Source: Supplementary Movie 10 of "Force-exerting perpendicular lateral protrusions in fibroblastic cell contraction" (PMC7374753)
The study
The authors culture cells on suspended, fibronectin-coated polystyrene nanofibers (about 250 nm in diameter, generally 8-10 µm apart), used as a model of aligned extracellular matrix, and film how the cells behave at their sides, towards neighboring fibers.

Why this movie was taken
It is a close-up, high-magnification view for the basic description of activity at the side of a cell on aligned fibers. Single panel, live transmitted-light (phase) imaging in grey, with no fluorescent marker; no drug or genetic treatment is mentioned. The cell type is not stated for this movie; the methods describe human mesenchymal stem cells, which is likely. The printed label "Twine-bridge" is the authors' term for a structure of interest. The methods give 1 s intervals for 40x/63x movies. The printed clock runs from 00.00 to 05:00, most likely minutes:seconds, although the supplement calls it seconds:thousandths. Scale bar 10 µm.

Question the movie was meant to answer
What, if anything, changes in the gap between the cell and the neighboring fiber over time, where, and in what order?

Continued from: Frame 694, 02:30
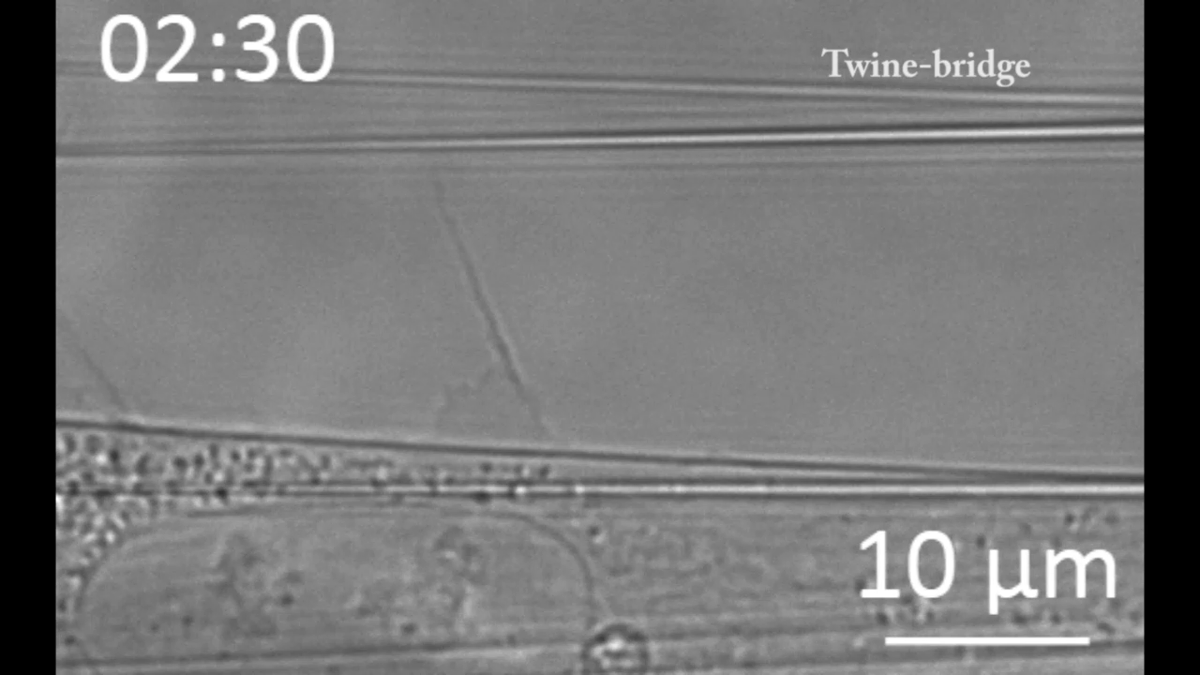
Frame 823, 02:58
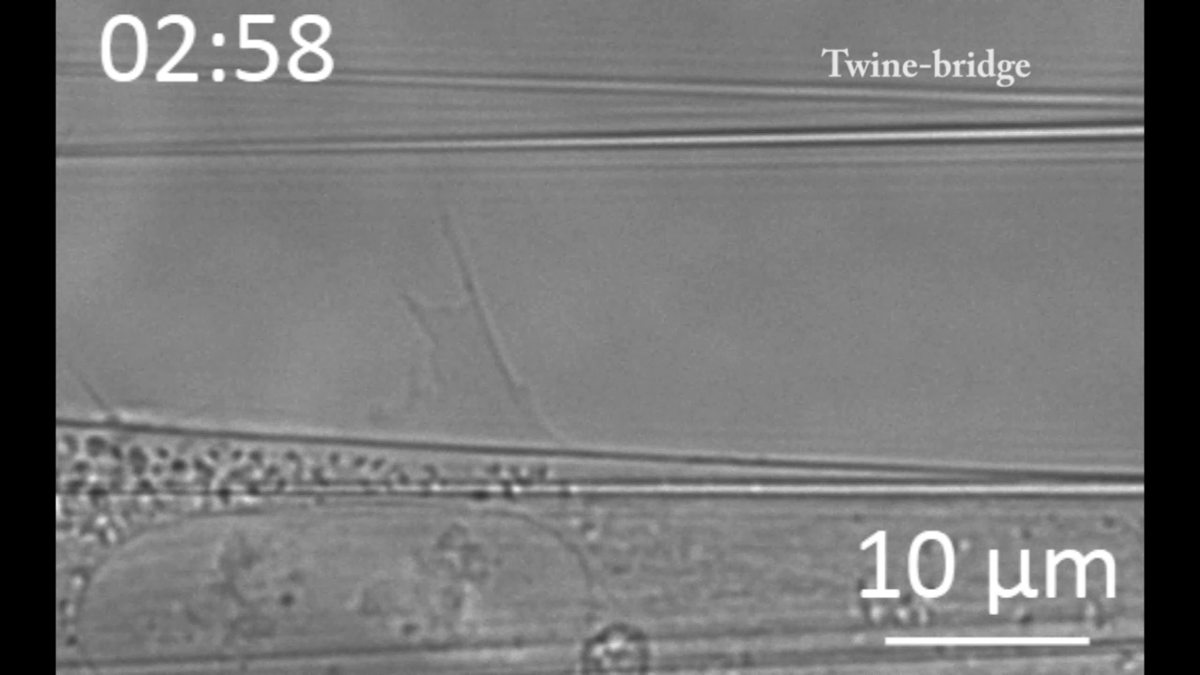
The cell is now driving the sheet up its longer protrusion. The point where sheet meets shaft climbs from about 4 µm to 7 µm above the flank, roughly halfway across the gap, mostly between 02:30 and 02:49. At around 8 µm/min this is fast but plausible for actin-driven lamellipodial growth, with membrane perhaps also unfolding. This is the rise along the strand that I said would support a bridge forming, and it suggests the shaft acts as a scaffold.

From about 02:49 the advance turns sideways: the sheet's upper corner becomes a pointed spike about 3 µm from the shaft, on the side facing the companion protrusion, while its foot spreads to a base near 9 µm. The spike probably holds bundled actin; the margin between it and the shaft curves inward, as membrane tension would shape an edge held at two supports.

The shaft's visible end now lies about 3 µm from the fiber, so anchoring and a completed bridge remain unproven. The companion strand shows little lasting change.

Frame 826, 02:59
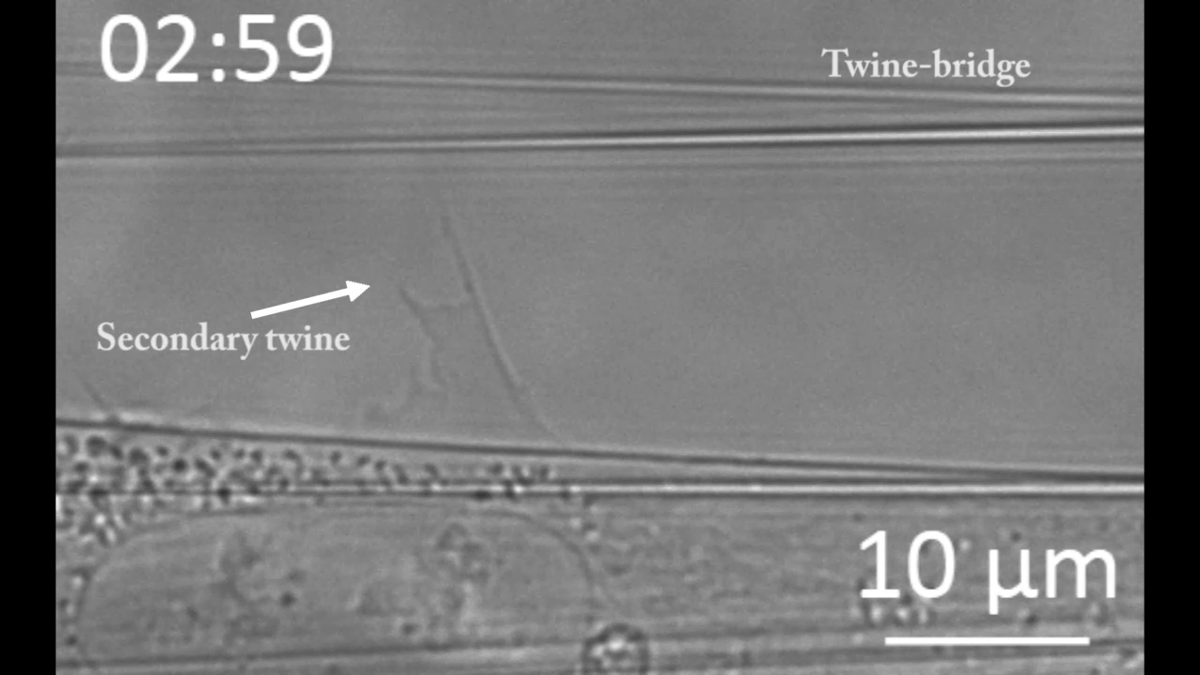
The cell has changed little in this second, but the authors now label the spike at the sheet's upper corner a "secondary twine". They read it as a second strand, arising from the sheet's free edge rather than directly from the flank. The frames support that origin: the spike continues the sheet's margin on the side facing the companion protrusion, and a faint, inward-curving edge still joins it to the first shaft. Actin filaments in the sheet are probably converging into a bundle that pushes the membrane to a point, as in the convergent-elongation model of filopodia growing out of a lamellipodial network (PMC2538570), though a fold in the margin could look similar.

The spike looks slightly sharper and perhaps a few tenths of a micrometer longer, too little to separate growth from focus. Its tip is still about 7 µm from the neighboring fiber, so it has not visibly engaged. Continued extension toward the fiber, with the sheet filling in behind, would support its acting as a second scaffold.

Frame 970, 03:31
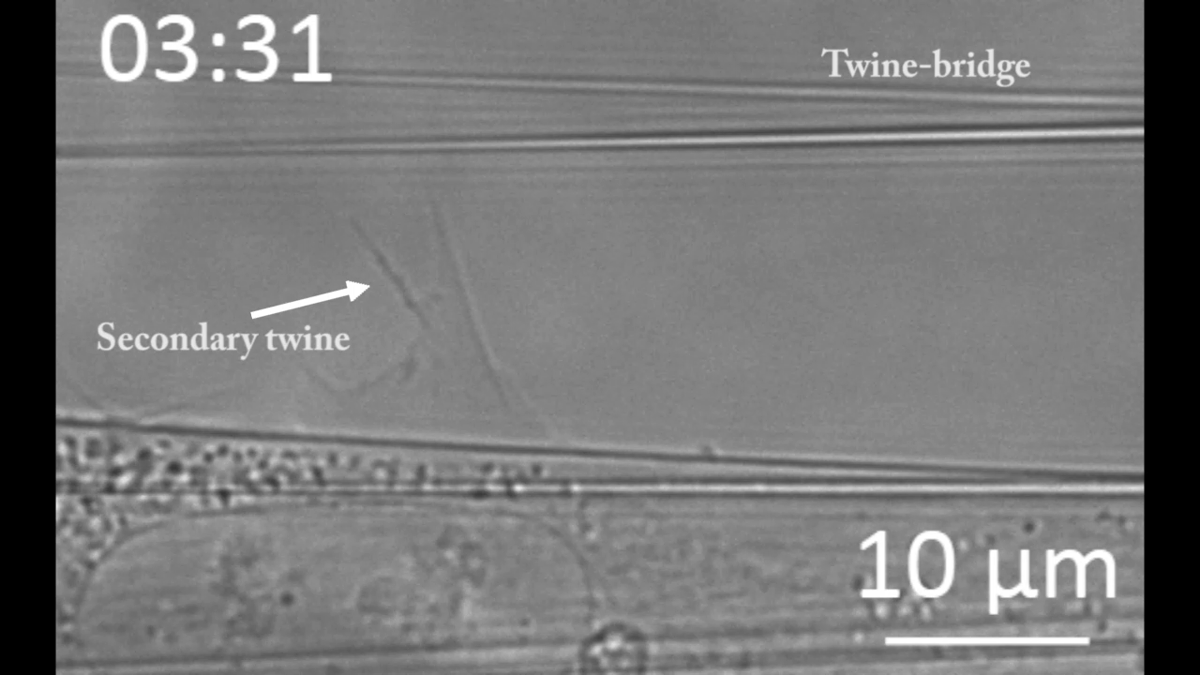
The cell is extending its secondary twine steadily toward the neighboring fiber, as expected if it is becoming a second scaffold. Its tip advances about 4 µm in 32 s and now lies roughly 3 µm short of the fiber, so contact is not shown. The gradual advance, near 8 µm/min, fits actin polymerizing at the tip better than a sudden swing through focus. The twine also looks darker and straighter, perhaps from filament bundling.

Below it, the sheet's foot spreads along the flank toward the companion protrusion and draws into another pointed corner, about 12 µm from the first shaft's base. The margin between this corner and the twine curves inward, probably because tension rounds the membrane between two protruding points. The sheet has not clearly filled in behind the advancing twine; its edge toward the first shaft has grown faint.

That shaft shifts about 0.5 µm toward the twine, possibly pulled through the sheet. A low, thin process also appears beside the companion strand.

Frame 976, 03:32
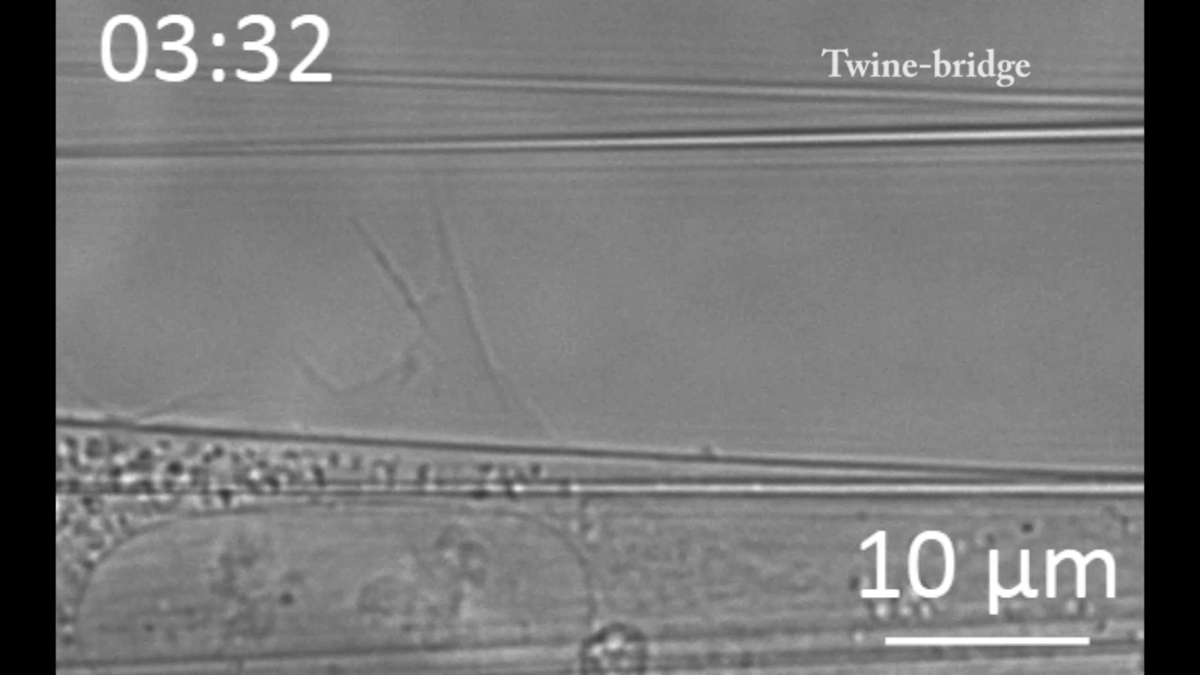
The cell has changed little in this second: the secondary twine keeps its angle and its tip remains about 3-3.5 µm short of the neighboring fiber, so it has not visibly engaged. It looks slightly crisper, which one second cannot separate from a focus shift.

With the authors' label gone, the sheet's lower corner, nearest the companion protrusion, shows more clearly as a short, fine point angled outward, its tip 3-4 µm from the flank. It may be another actin bundle starting from the free edge, though a folded margin could look the same.

The first shaft is not straight in either frame: including its foot, it bows toward the secondary twine by about 1 µm. That fits sideways pull through the faint membrane between them, but a flexible, unanchored strand could also bend this way. The sheet still ends well below the fiber, so no bridge is shown.

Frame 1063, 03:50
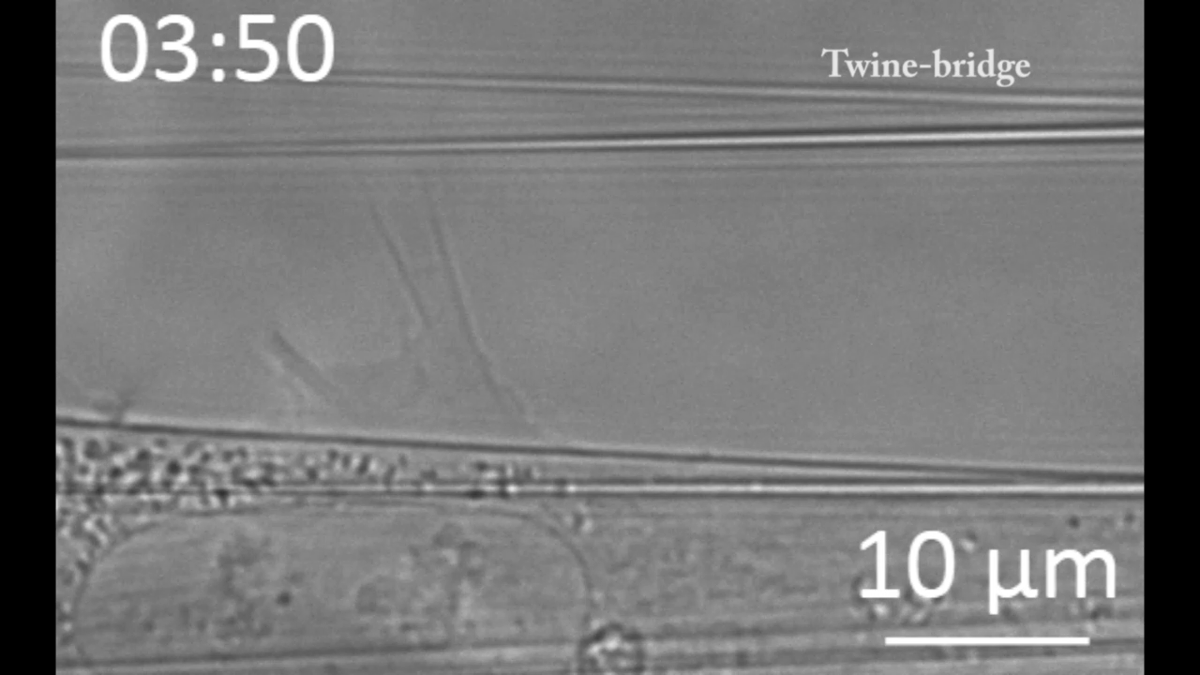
The cell is shifting growth to the sheet's lower corner nearest the companion protrusion, while its secondary twine swings toward the first shaft. The twine turns mainly between 03:35 and 03:41, rotating by roughly 10° in all and narrowing the gap between the two strands near its tip from about 4.5 to 3 µm. Such free pivoting argues that the tip was not yet anchored; membrane tension between the strands probably draws it in. Its visible length shrinks during the turn and returns by 03:50, so focus or tilt probably explains this better than retraction and regrowth. The tip remains about 2-3 µm short of the fiber.

With the strands closer, the membrane edge that joins them starts to climb, by about 1 µm between 03:42 and 03:50, so the sheet is again advancing between its two supports. The fine point at the lower corner becomes a thicker, darker spike whose tip moves out by about 2 µm, consistent with an actin bundle growing from the free edge, though folded membrane could contribute. Between this spike and the twine, the sheet's margin stays low, so no bridge has formed. Beside the companion, the low process shrinks between about 03:35 and 03:42 and a short, blurred stub rises instead, probably renewed probing.

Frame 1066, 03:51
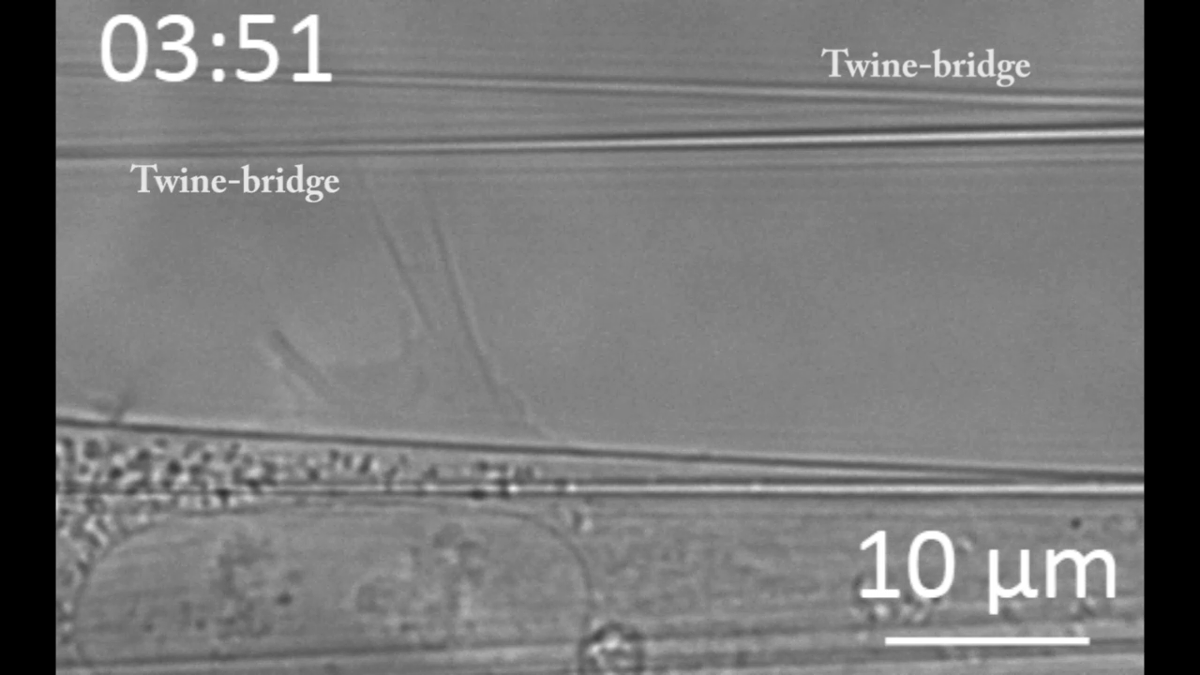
The cell's secondary twine now appears to reach almost to the neighboring fiber, and the authors place a second "twine-bridge" label beside it, apparently reading it as spanning the gap. A faint outer segment continues the shaft's line to within about 1 µm of the fiber, where a gap of roughly 2.5 µm was visible a second earlier. Actin polymerization is far too slow to add that length in one second, so the segment was probably already there and tilted into focus, or straightened. The earlier gap therefore probably overstated the tip's distance.

If the tip has attached, integrins could bind the fiber's fibronectin and let the cell load the strand. However, contact itself fades into the fringes beside the fiber, so attachment is the authors' reading rather than something shown here. The sheet still ends well below the fiber, and the lower spike barely changes. A twine that now stops pivoting would support anchoring.

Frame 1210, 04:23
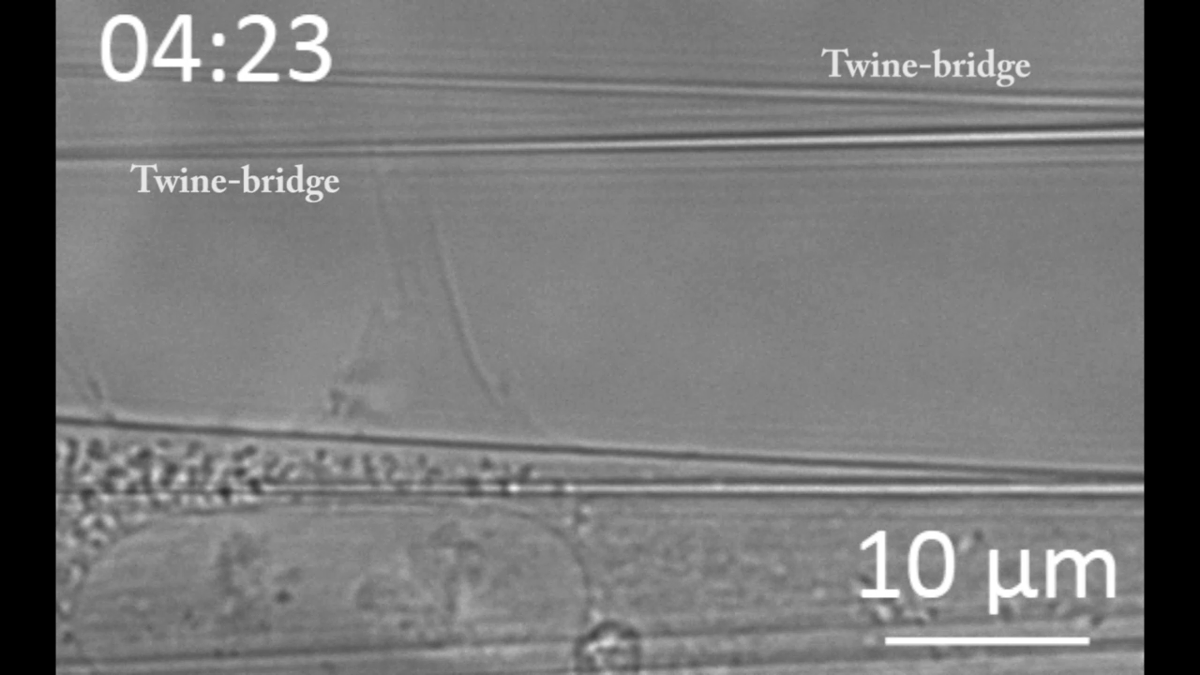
The cell is now filling the space between its two long strands with membrane. The edge that joins them climbs steadily from about 5.5 µm short of the neighboring fiber to about 3 µm by 04:12, near 8 µm/min, then becomes too faint to follow. That steady pace fits actin pushing a sheet forward between two supports. The first shaft's curve suggests tension across this shared membrane.

Meanwhile the unattached spike at the sheet's lower corner collapses. It sharpens and swings toward the secondary twine by 04:07, then within about 5 s shrinks to a compact bright-and-dark knot, probably buckling or turning along the optical axis, and by 04:17–04:23 it lies crumpled near the flank. That speed suits mechanical collapse better than actin depolymerization alone; with no anchor to resist membrane tension, its membrane is probably folding back into the sheet as a ruffle.

The sheet's stepped margin becomes a slope running from this fold to the twine, roughly 6 µm above the flank. The twine's outer end shifts only about 0.5 µm while its lower part moves away from the first shaft, leaving the strands more nearly parallel. Its end reaches the fringes beside the fiber but no thread is detectable beyond, so attachment is favored by the steadiness rather than shown. A tapered bridge is forming, but a continuous sheet reaching the fiber is not visible.

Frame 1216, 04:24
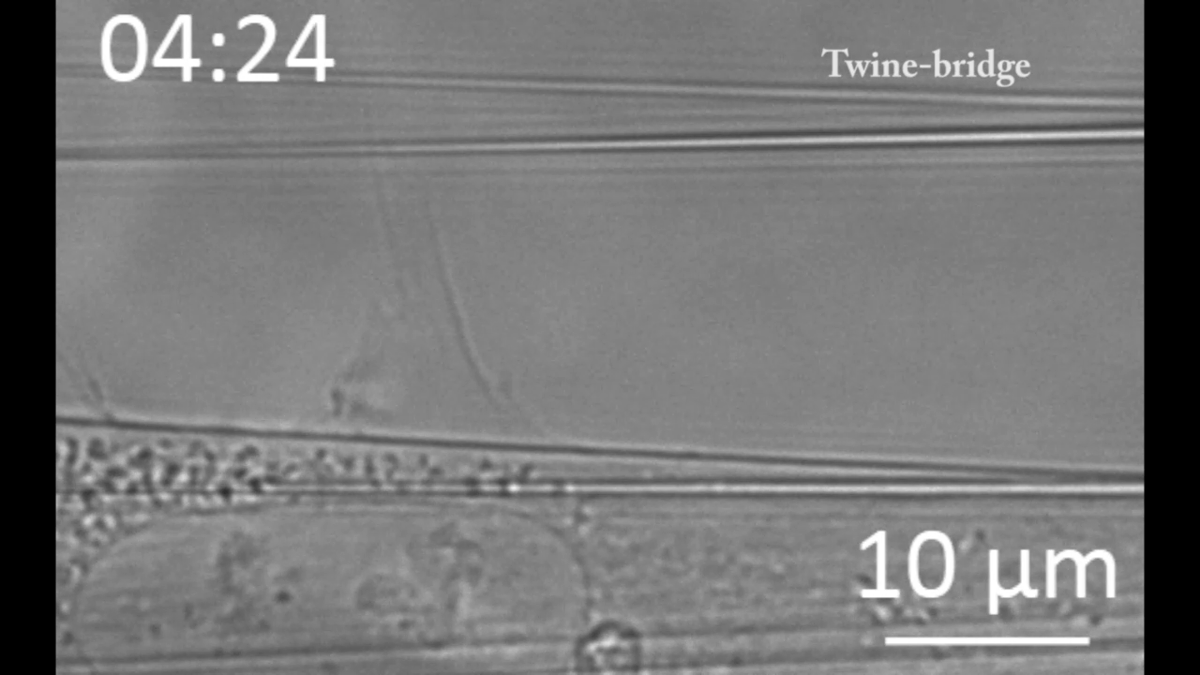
The cell has changed little in this second: both long strands keep their angles, and the collapsed spike stays crumpled near the flank. The authors' nearby "Twine-bridge" label has gone, showing no other strand in the gap it covered, so the label probably referred to the secondary twine. That twine's thread still fades into the fringes beside the neighboring fiber. Its steadiness fits an anchored tip, but one second is too short to test this.

The first shaft's foot now shows more clearly as a smooth flare away from the companion protrusion, running past the small dark spot near its base to meet the flank about 2 µm farther along. Membrane tension probably shapes this curve, with the strand and flank as supports, although better focus could explain its new clarity. On the other side, the sheet's sloping margin looks slightly fainter, too little to call retraction. The bridge therefore remains a tapered base with membrane between two thin strands, last traced to about 3 µm from the fiber, not a continuous sheet reaching it.

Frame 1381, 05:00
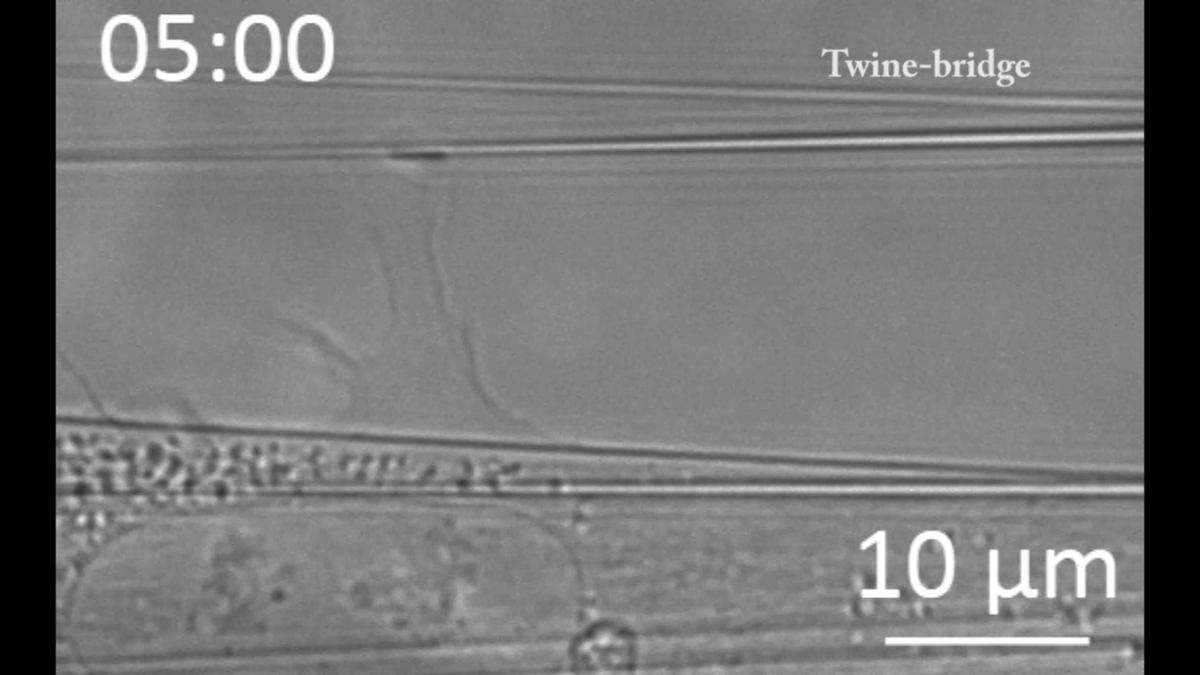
The cell now probably grips the neighboring fiber with membrane and widens the bridge below. A thread in line with the secondary twine appears beyond the fiber by about 04:33. By 04:44–04:50 it has bent into an inverted V, its peak about 2.5 µm past the fiber and its feet about 3 µm apart on it; the V then sinks onto the fiber, and at 04:58–05:00 a dark patch about 3 µm long lies there, seen first on the far and then on the near edge. Membrane therefore probably folded back and wrapped around the fiber, as protrusions do along similar suspended fibers (PMC10497540), and integrins could bind fibronectin there. The fiber shows no local kink, but has drifted about 0.1 µm toward the cell in this interval.

Below, the sheet's margin facing the companion protrusion climbs the secondary twine from about 6 µm to more than 11 µm above the flank by 04:44, leaving a smooth inward curve from a base about 9 µm wide to a neck of about 2.3 µm. From about 04:45 a second faint edge flares from the first shaft to the fiber, and a dark swelling climbs about 3 µm up that shaft. Membrane tension probably shapes these edges and actin supports the sheet, although its last stretch is faint.

The crumpled lower spike fans open by 04:35 and extends 6 µm or more by 04:42, too fast for polymerization alone, so stored folds probably reopened. Side probing continues near the companion, where a low, arched process rises.

